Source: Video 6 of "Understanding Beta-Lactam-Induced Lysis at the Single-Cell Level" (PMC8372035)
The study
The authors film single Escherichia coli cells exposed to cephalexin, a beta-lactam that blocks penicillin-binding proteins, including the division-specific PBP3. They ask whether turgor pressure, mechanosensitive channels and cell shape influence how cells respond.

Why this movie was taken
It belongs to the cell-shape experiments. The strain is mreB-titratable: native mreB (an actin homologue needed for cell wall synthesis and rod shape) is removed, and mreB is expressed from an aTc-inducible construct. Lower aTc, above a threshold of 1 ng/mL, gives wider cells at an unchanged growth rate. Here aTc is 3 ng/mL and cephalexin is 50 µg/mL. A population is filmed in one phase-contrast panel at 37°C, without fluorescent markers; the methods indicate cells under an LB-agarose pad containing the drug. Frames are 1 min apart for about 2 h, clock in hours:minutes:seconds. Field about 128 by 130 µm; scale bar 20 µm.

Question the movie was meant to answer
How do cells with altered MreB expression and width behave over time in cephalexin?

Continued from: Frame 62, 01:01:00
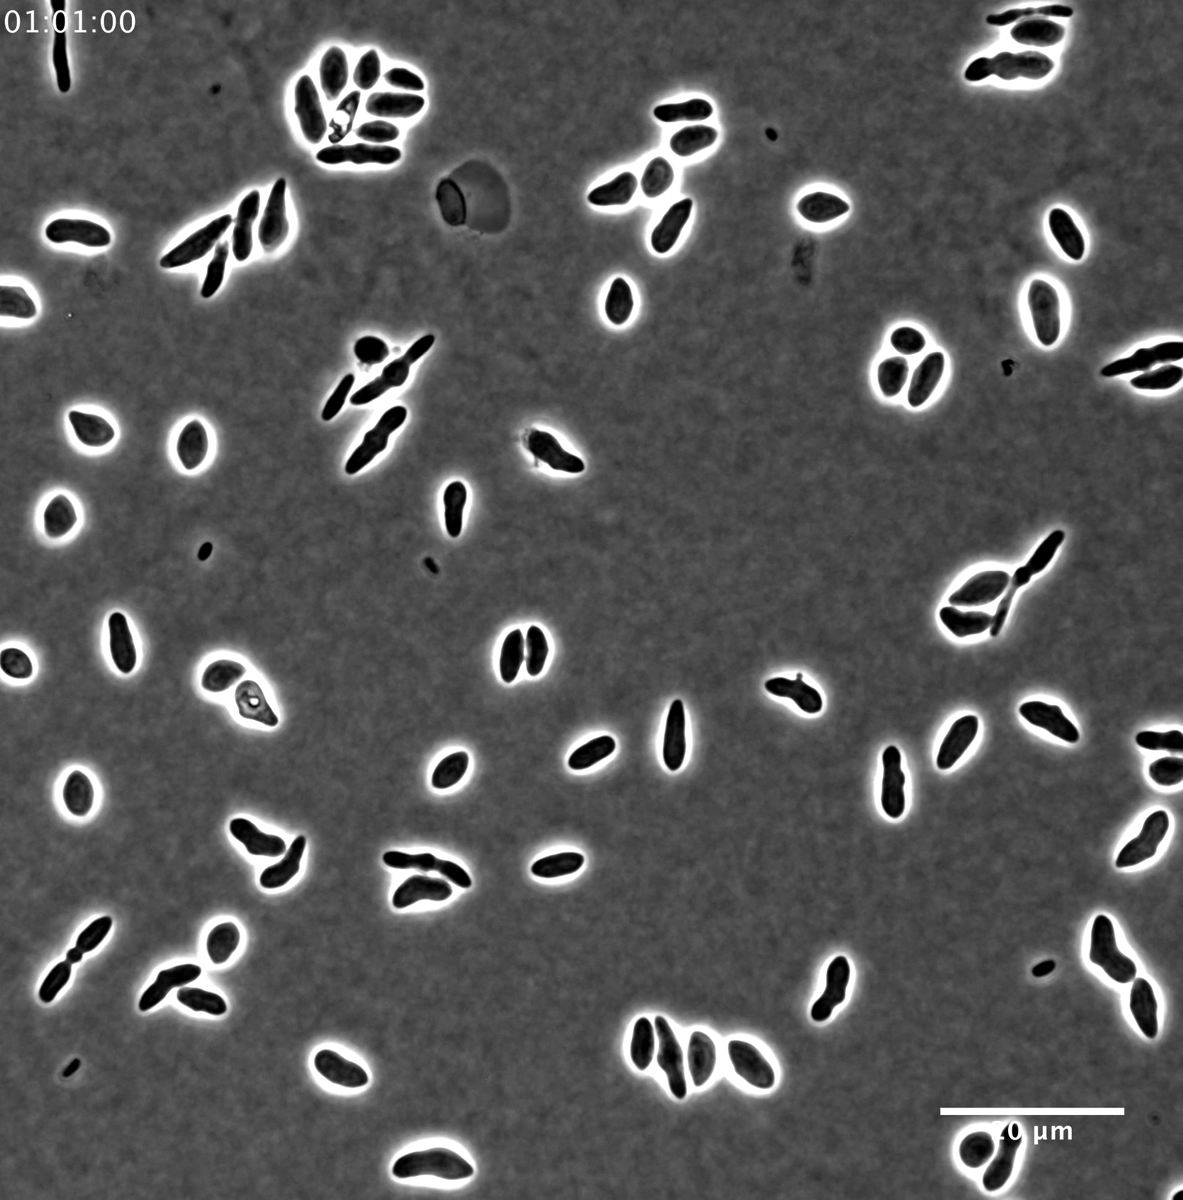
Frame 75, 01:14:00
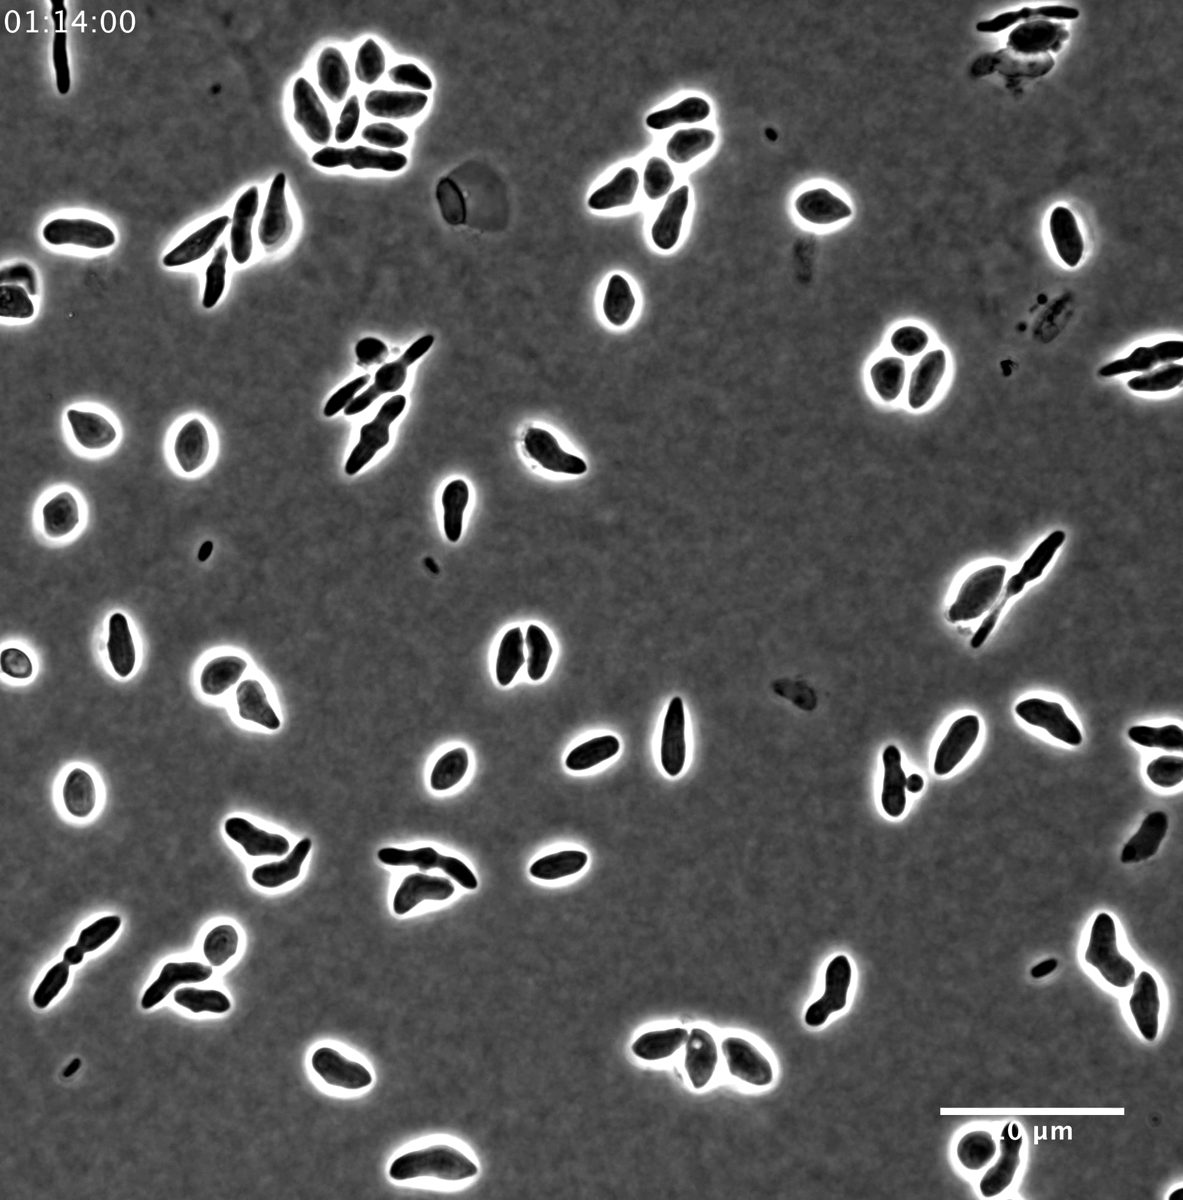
Lysis is accelerating: at least seven cells fail in 13 minutes, more than in all the time before, as wall defects probably outpace repair during continued growth. The waist-blebbed cell follows the leak sequence: its bleb gives way by 01:03:00, its body loses its halo by 01:04:00, then fades slowly to a ghost. Others break quickly. A large, wide cell still looks intact at 01:13:00 but is granular debris a minute later. Touching neighbours usually survive, so failure remains cell by cell, although they swing or spread into the space the lost cell held.

Blebbing need not kill at once: a rod puts out a bleb near its waist by 01:04:00, and it grows to nearly 2 µm by 01:14:00 while the body stays dense, so the escaping membrane is still sealed.

The two pale cells with bright inclusions lose them and look dense again, so that state can reverse. It is at best a partial recovery: the spindle is now smaller than before, and the other barely enlarges while its neighbour does. Probably the cytoplasm shrank after a transient leak and the spaces closed once the membrane resealed, but growth did not resume.

Growth is slowing elsewhere too: survivors gain about 14% in area in this interval, and none visibly divides.

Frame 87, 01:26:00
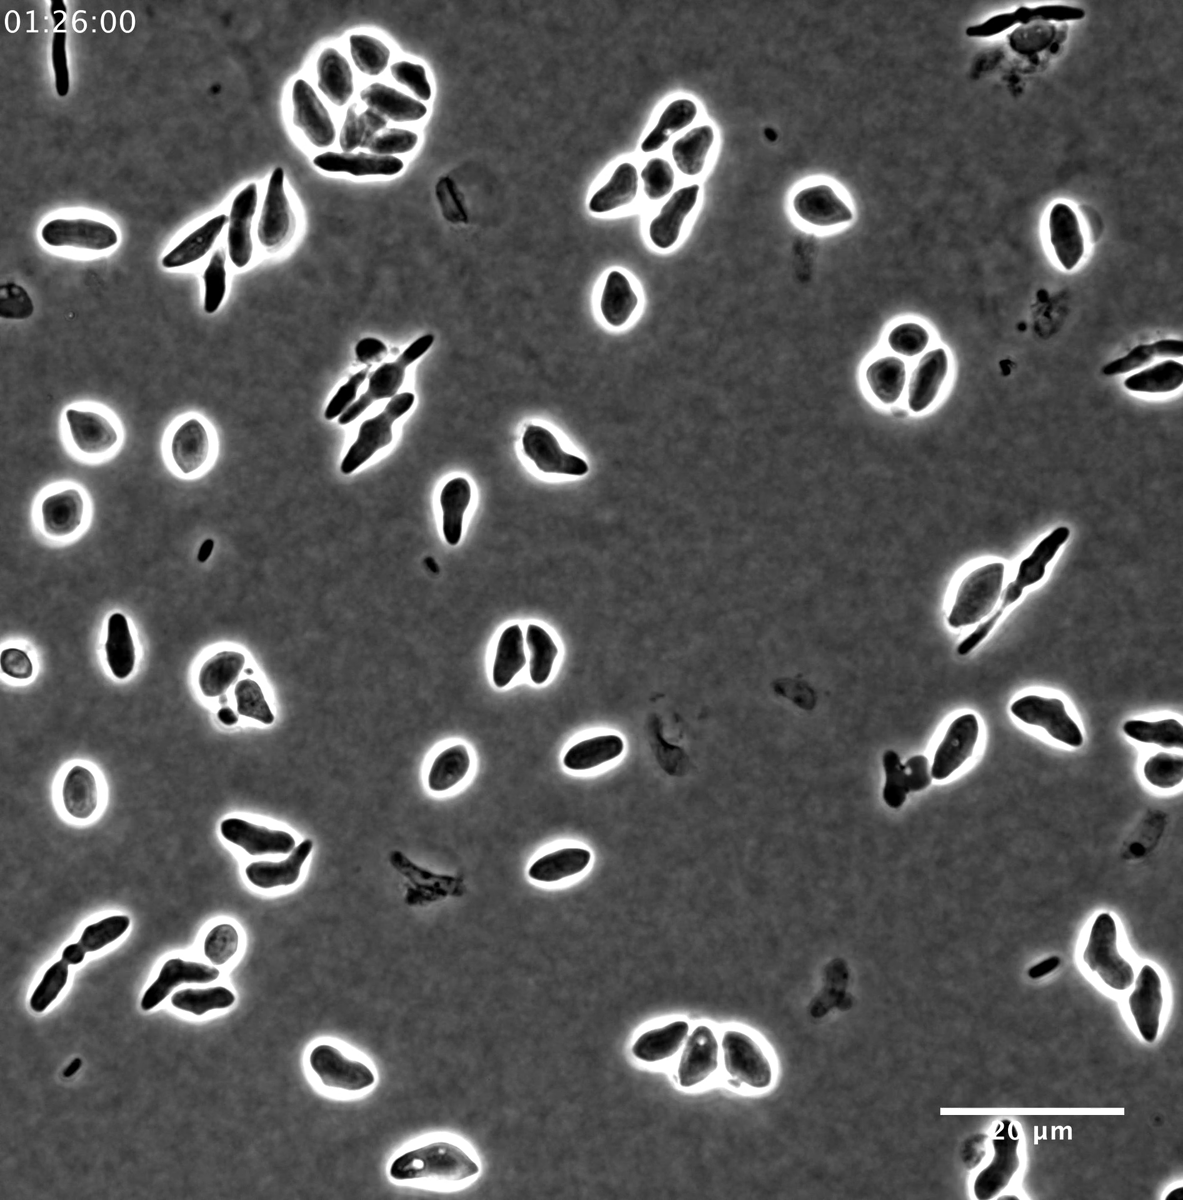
Lysis continues at about the same pace, with at least seven more cells failing in 12 minutes, some by slow leak and others by abrupt rupture. The rod that blebbed at its waist stays dense until 01:22:00, then loses its halo by 01:23:00. Its sealed bleb therefore lasted roughly 18 minutes, until the membrane probably tore or became too leaky. A bent cell goes faster: it blebs along its flank at 01:18:00, darkens by 01:19:00, then fades. A tapered rod still looks intact at 01:25:00 but is debris a minute later, so being slender gives no lasting protection.

A curved cell lyses by 01:16:00, and the constricted filament touching it follows by 01:21:00. That delay fits separate wall failures better than one shared burst, although lost support may have contributed.

A wide cell develops bright inclusions by 01:24:00 inside an intact outline, perhaps another partial leak with cytoplasmic shrinkage. The narrow-necked pair survives with its mid-cell swelling, still undivided.

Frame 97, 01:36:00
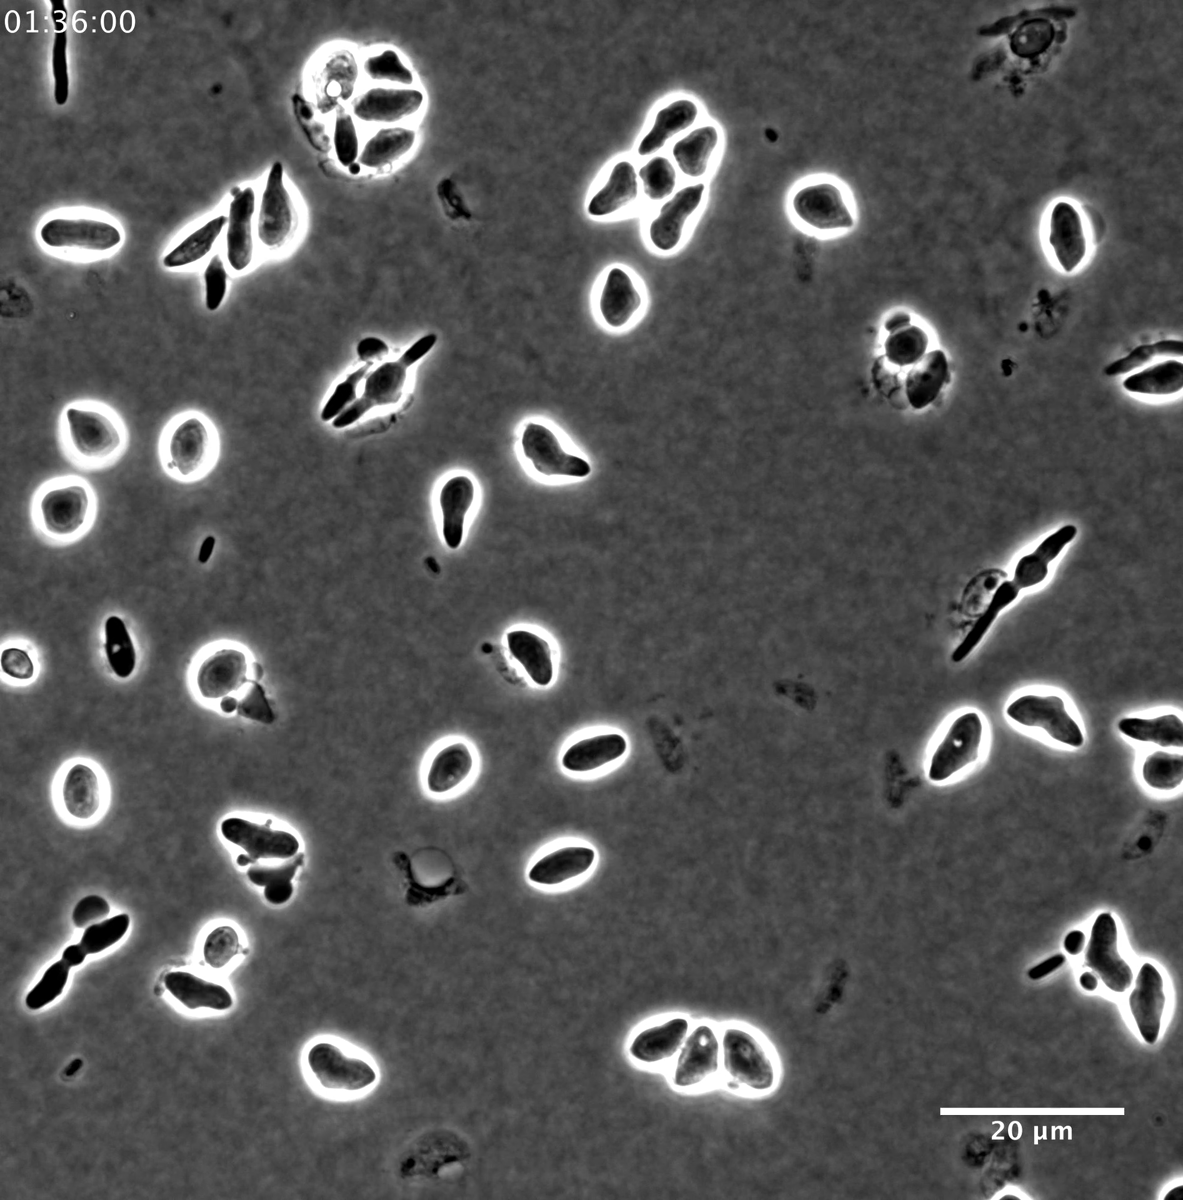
Lysis speeds up sharply: at least thirteen cells leak or burst in ten minutes, roughly twice the previous pace, as widening wall defects probably outrun repair. The crowded cluster loses two cells at once by 01:27:00 and a third by 01:32:00, and the survivors rearrange each time. In the isolated trio, one cell blebs and darkens by 01:28:00, and a rounded neighbour blebs by 01:29:00 and ruptures by 01:36:00; the third then shows a dark bleb but stays dense. Such grouping could reflect shared age and strain or lost mutual support.

Stalled division sites fail in different ways. A rod with a clear mid-cell bulge blows out a sphere from its flank beside the bulge at 01:29:00; it reaches about 7 µm as the body empties, and both are gone by 01:31:00. The narrow-necked pair fails between 01:34:00 and 01:36:00, when a roughly 4 µm bleb emerges from one half's flank, not from the mid-cell swelling. Both halves darken together, suggesting that their cytoplasms were still joined through an unfinished septum.

The wide cell with bright inclusions is a ghost by 01:31:00, so that state can directly precede lysis. A wide cell beside a constricted filament bursts by 01:32:00, while the filament survives. A curved cell grows two rounded blebs from 01:29:00 yet stays dense, so its membrane is probably still sealed.

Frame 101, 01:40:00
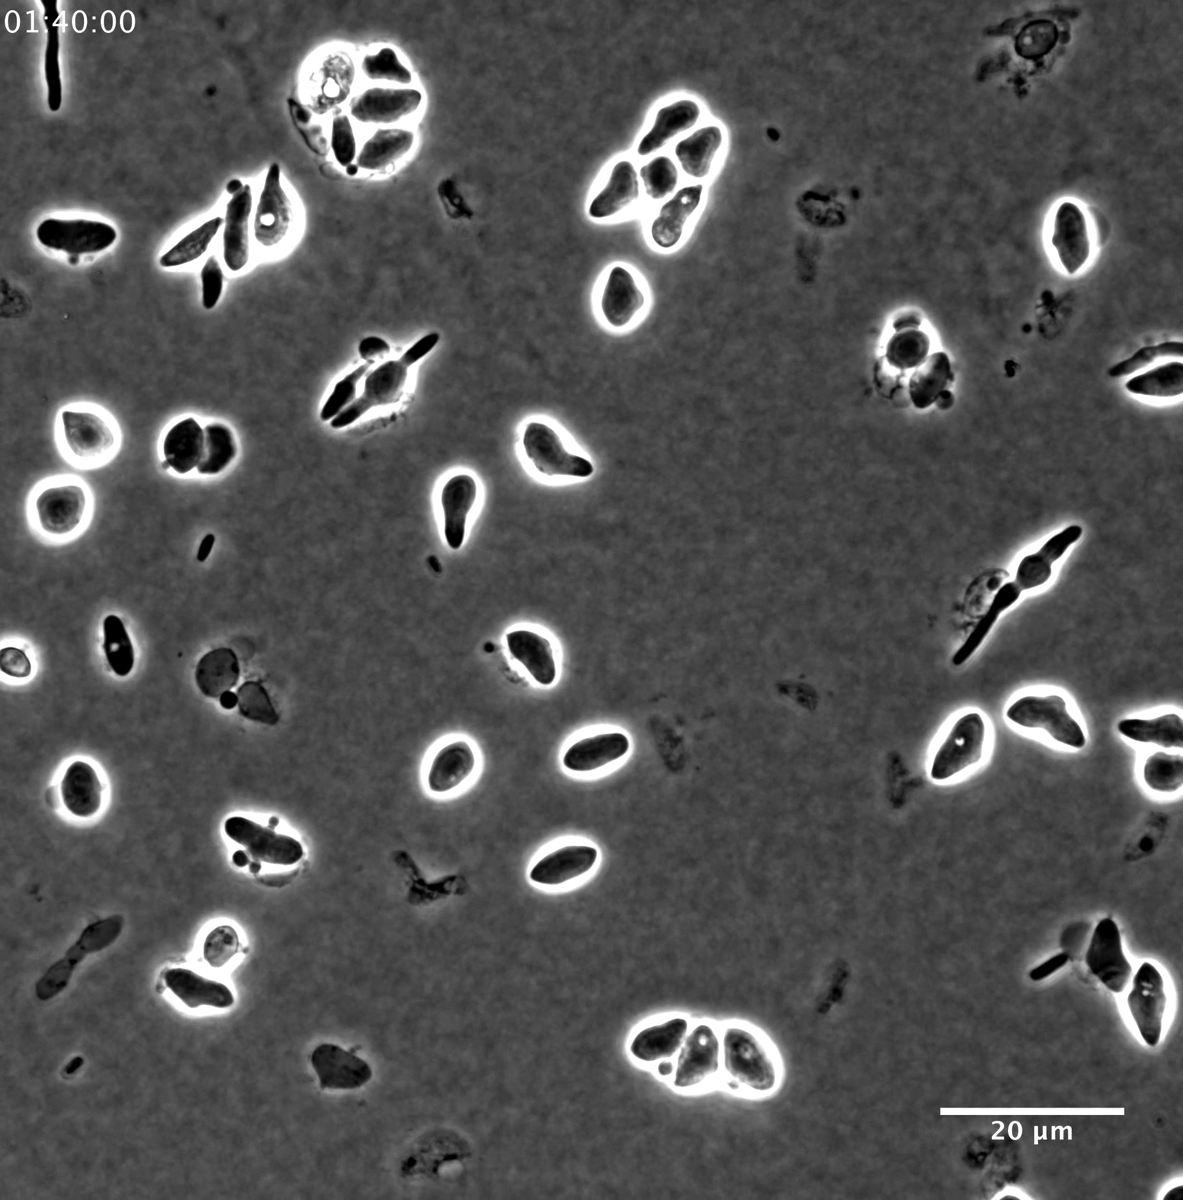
The population's collapse quickens: about seven more cells leak or burst in four minutes, against at least thirteen in the previous ten, as wall damage probably reaches its limit in many cells together. Modes still differ. An isolated, dense, pointed cell ruptures by 01:37:00 and is debris a minute later. A bean-shaped cell loses its halo equally fast but keeps its outline, probably because much of its wall remains after the contents escape. The narrow-necked pair fades to a joined ghost, supporting a shared leak. The curved cell with two sealed blebs darkens by 01:38:00, and its blebs then fade.

Two pale ovals show how that state can end. One shows bright inclusions at 01:37:00, then loses them and darkens by 01:39:00 as a bleb appears on its flank; the other suddenly becomes dark and two-lobed by 01:40:00, probably a collapsing body beside a bleb of similar size. So losing inclusions can mark leakage as well as recovery. Two clustered cells now show new inclusions, their fate still open.

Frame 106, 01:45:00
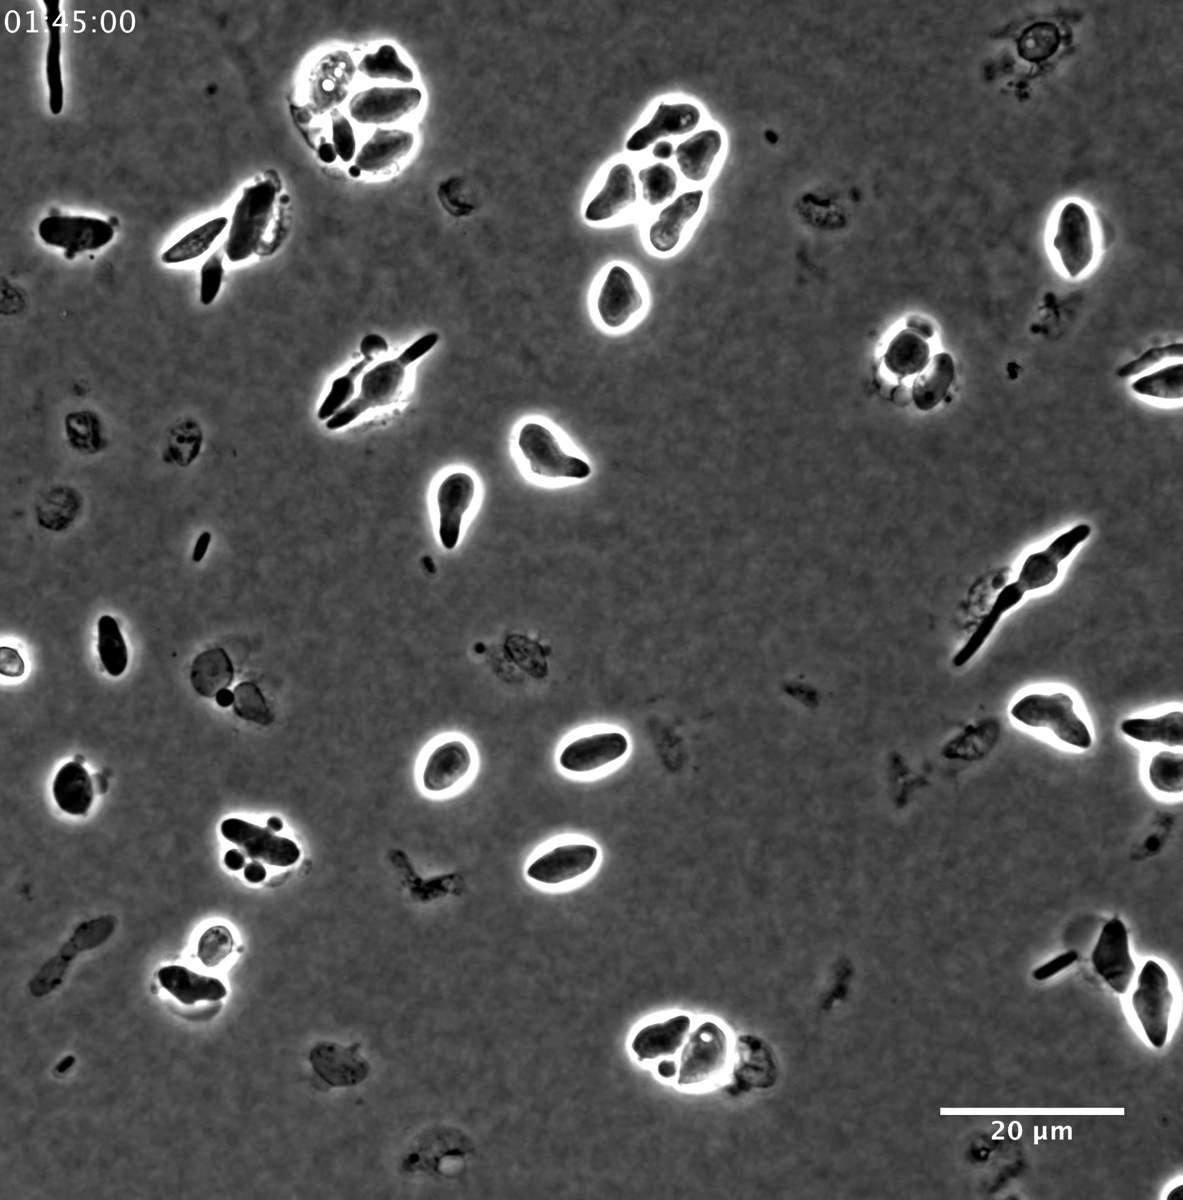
Rapid lysis continues: at least six cells still dense at 01:40:00 are debris five minutes later, as turgor probably finds fatal gaps in their weakened walls. One pale oval is gone by 01:41:00; its neighbour shows a tiny bright inclusion at 01:43:00 and is debris by 01:45:00. The dark two-lobed cell, already leaking, gains bright inclusions for about two minutes, then collapses by 01:43:00. Inclusions therefore also form after leakage and look more like a sign of a failing cytoplasm than a distinct route to death.

Crowding shapes these failures. When the tapered, inclusion-bearing cell in one cluster bursts by 01:42:00, the adjacent rod broadens at once. After another cluster loses its end cell by 01:45:00, the remaining inclusion-bearing neighbour becomes wider and rounder. Probably these neighbours had been squeezed together, so lysis removes support and lets the survivor expand, though rolling or reorientation could contribute.

Elsewhere, the oval that had begun to darken leaks further and blebs at several points around its outline by 01:41:00, so its wall has more than one gap. Several other ovals and constricted cells remain intact and undivided.

